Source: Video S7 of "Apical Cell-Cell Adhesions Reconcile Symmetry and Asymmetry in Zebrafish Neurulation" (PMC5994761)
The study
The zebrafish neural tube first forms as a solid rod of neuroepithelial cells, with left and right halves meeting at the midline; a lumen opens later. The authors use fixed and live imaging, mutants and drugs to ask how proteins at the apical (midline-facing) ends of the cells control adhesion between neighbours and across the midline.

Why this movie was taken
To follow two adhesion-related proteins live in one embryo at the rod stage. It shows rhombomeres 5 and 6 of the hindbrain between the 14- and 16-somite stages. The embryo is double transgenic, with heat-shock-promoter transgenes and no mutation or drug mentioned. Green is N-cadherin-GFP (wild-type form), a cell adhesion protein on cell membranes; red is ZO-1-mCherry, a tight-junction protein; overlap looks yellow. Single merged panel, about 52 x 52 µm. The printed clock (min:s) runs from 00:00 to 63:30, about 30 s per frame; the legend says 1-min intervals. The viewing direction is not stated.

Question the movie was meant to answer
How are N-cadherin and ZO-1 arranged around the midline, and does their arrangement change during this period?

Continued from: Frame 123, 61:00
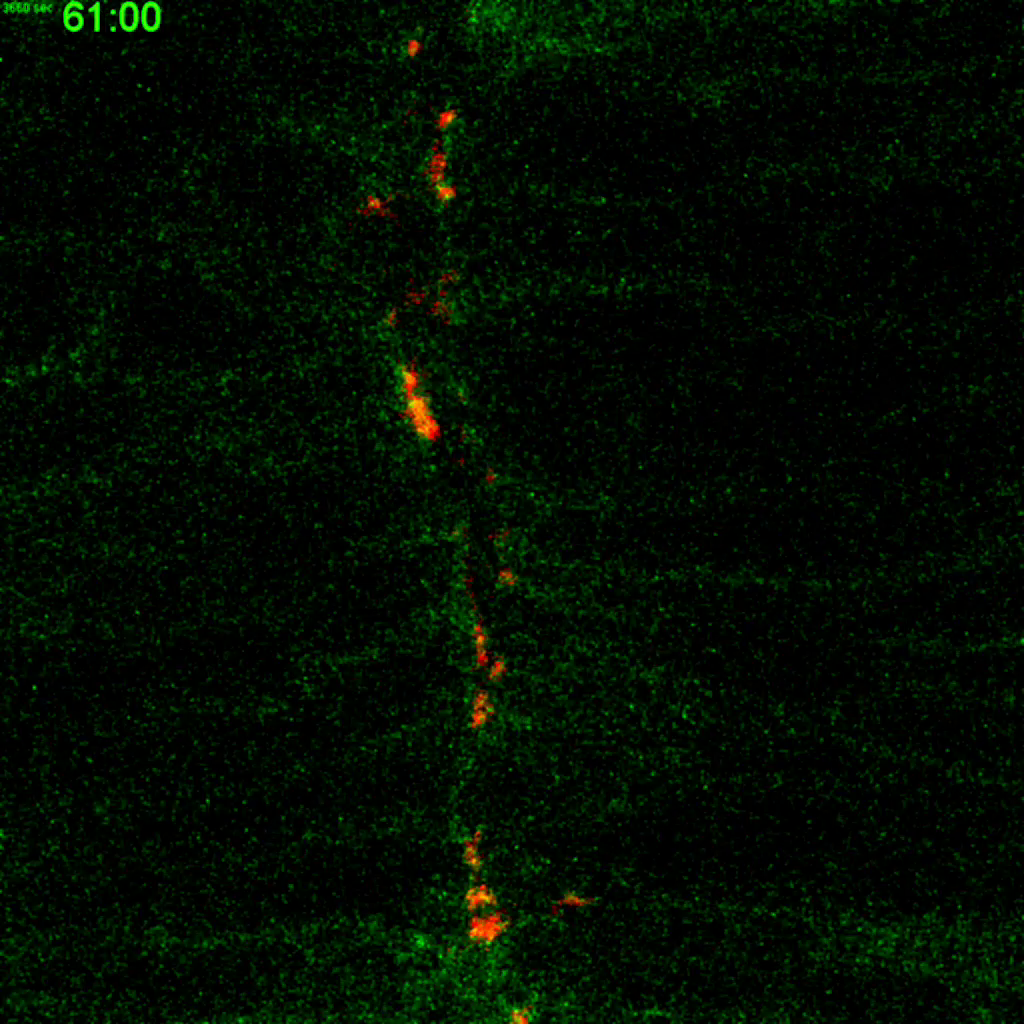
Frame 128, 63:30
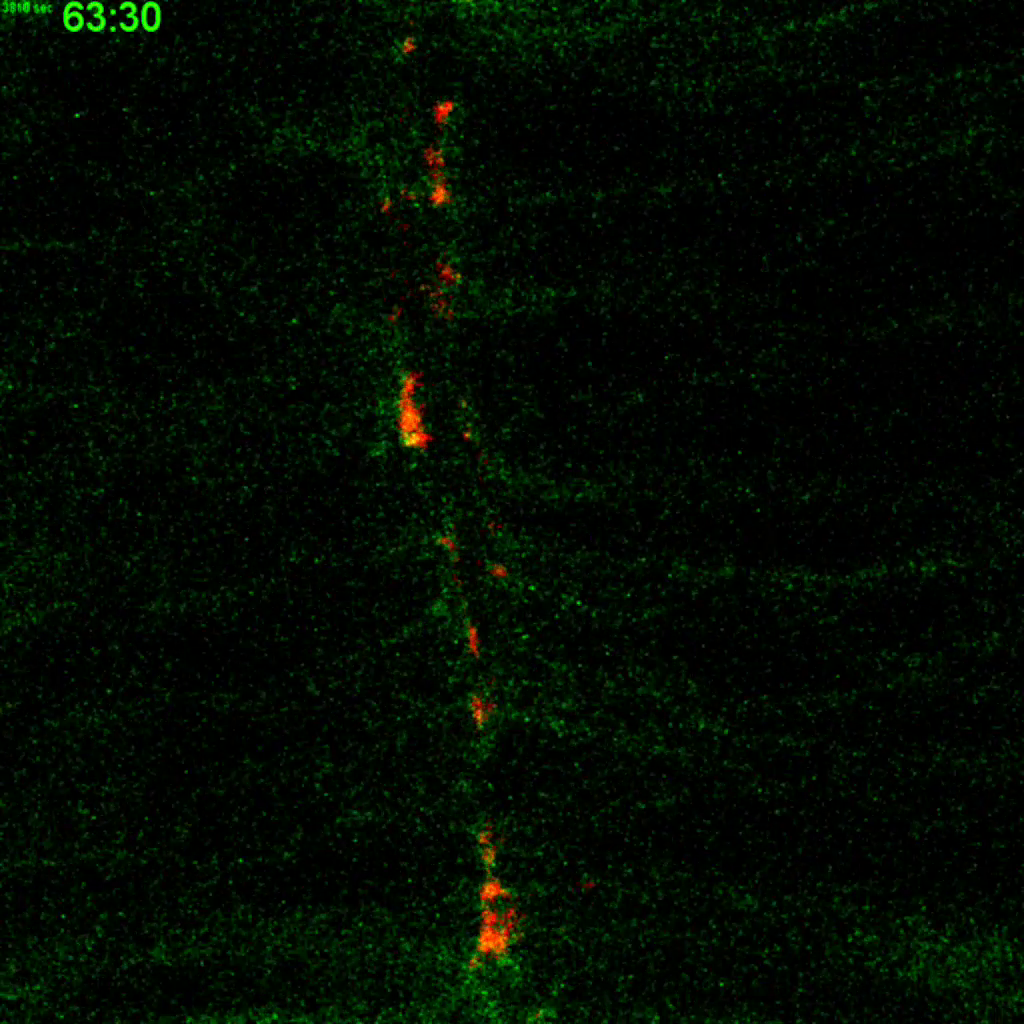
The rod ends this movie with its apical junctions aligned along the midline, but not everywhere in a single file. The far clump and the young interface's strand nearly join into one line, and the upper clump, staying near 4 µm, swings from about 20° off the midline to within about 10°. In the middle cluster, two specks line up as the one beside them fades by 62:30, yet just above them two rows remain, now about 2.3 µm apart with little N-cadherin between. The left and right apical surfaces may be starting to part there, but a tilted ring could look the same, and no lumen is evident.

The ZO-1 strand on the young interface persists beside the far clump, but the rest keeps only faint N-cadherin. The far outer speck fades again, so its brightening was not lasting. The broken loop stays open with a shrinking outer patch.

Over the hour, broad clusters and loops off the midline have given way to fewer foci in a strip roughly half as wide. The strip is more broken than at the start, and the total ZO-1 in this plane is down to about a quarter, so part of the narrowing is loss from view, by disassembly or drift in depth, rather than gathering alone.

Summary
The two halves of the neural rod hold together while their cells build apical junctions and repeatedly round up at the midline. At 00:00 N-cadherin outlines lateral membranes and is enriched at the midline, where ZO-1 is mostly confined to clumps, strands and partial loops. Cells round beside these junctions from 01:30, and the junctions bend or rearrange without disappearing. The clearest division is at the far end, where a furrow cuts through a round cell between 07:30 and 09:30 with both proteins at its tip; the large midline cell may also divide around 05:00, but its sister is not identified. From 13:00 to 19:00 strands form loops resembling apical rings. From about 21:00 a faint N-cadherin interface with sparse ZO-1 specks spans a gap; its ZO-1 grows into a strand from 34:30 that persists and nearly joins the far clump by 59:00. Between 19:00 and 32:30 the far strand shortens toward the midline, consistent with actomyosin contraction or tilt. From about 45:00 the middle of the seam resolves into two rows, 0.8 µm apart at first and about 2.3 µm by 63:30. By the end the junctions occupy a narrower but more broken strip, with about a quarter of the initial ZO-1 in this plane. No lumen is evident.

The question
The movie answers this partly. N-cadherin is the broader protein, on lateral membranes and enriched at the midline; ZO-1 is mostly restricted to midline foci overlapping N-cadherin (00:00, 06:30). Some contacts carry N-cadherin with little ZO-1, including the border between the presumed sisters at 11:30 and parts of the seam at 38:30. The arrangement does change: oblique, branched clusters and loops (00:00–19:00) become fewer foci aligned along the midline (38:30, 63:30), in single file in places and in two parallel rows in the middle cluster (48:00, 63:30). One merged view cannot tell which row belongs to which side, or distinguish relocation from drift in depth. N-cadherin brightness cannot be compared across 38:00, when it steps up everywhere at once, presumably an imaging setting.

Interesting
1. The middle of the seam splits into two rows in both proteins, widening over about 18 minutes. These may be left and right apical borders parting before a lumen opens, as rings in the neural rod are known to form separately on each side (PMC7774892). Confidence is moderate that two rows exist, low that they are the two sides. Volumetric imaging with mosaically labelled left and right cells would test it.

2. Junctions persist beside rounding cells, then often rearrange as those cells relax (24:30–32:30, 53:00–61:00). Mitotic shape changes may help remodel the seam. I am fairly sure of the persistence, but less sure that rounding causes the remodelling. Chromosome and myosin reporters, with division blocked, could test it.

3. ZO-1 foci cover about a quarter of their starting area by 63:30, yet the remaining foci stay as bright. Uniform bleaching would dim them all, so foci may be dismantled or consolidated, or may have left the plane. N-cadherin dims steadily except for the step at 38:00, which bleaching or waning heat-shock expression could explain. Confidence is low. Stacks spanning the seam and endogenously tagged proteins would help distinguish these.

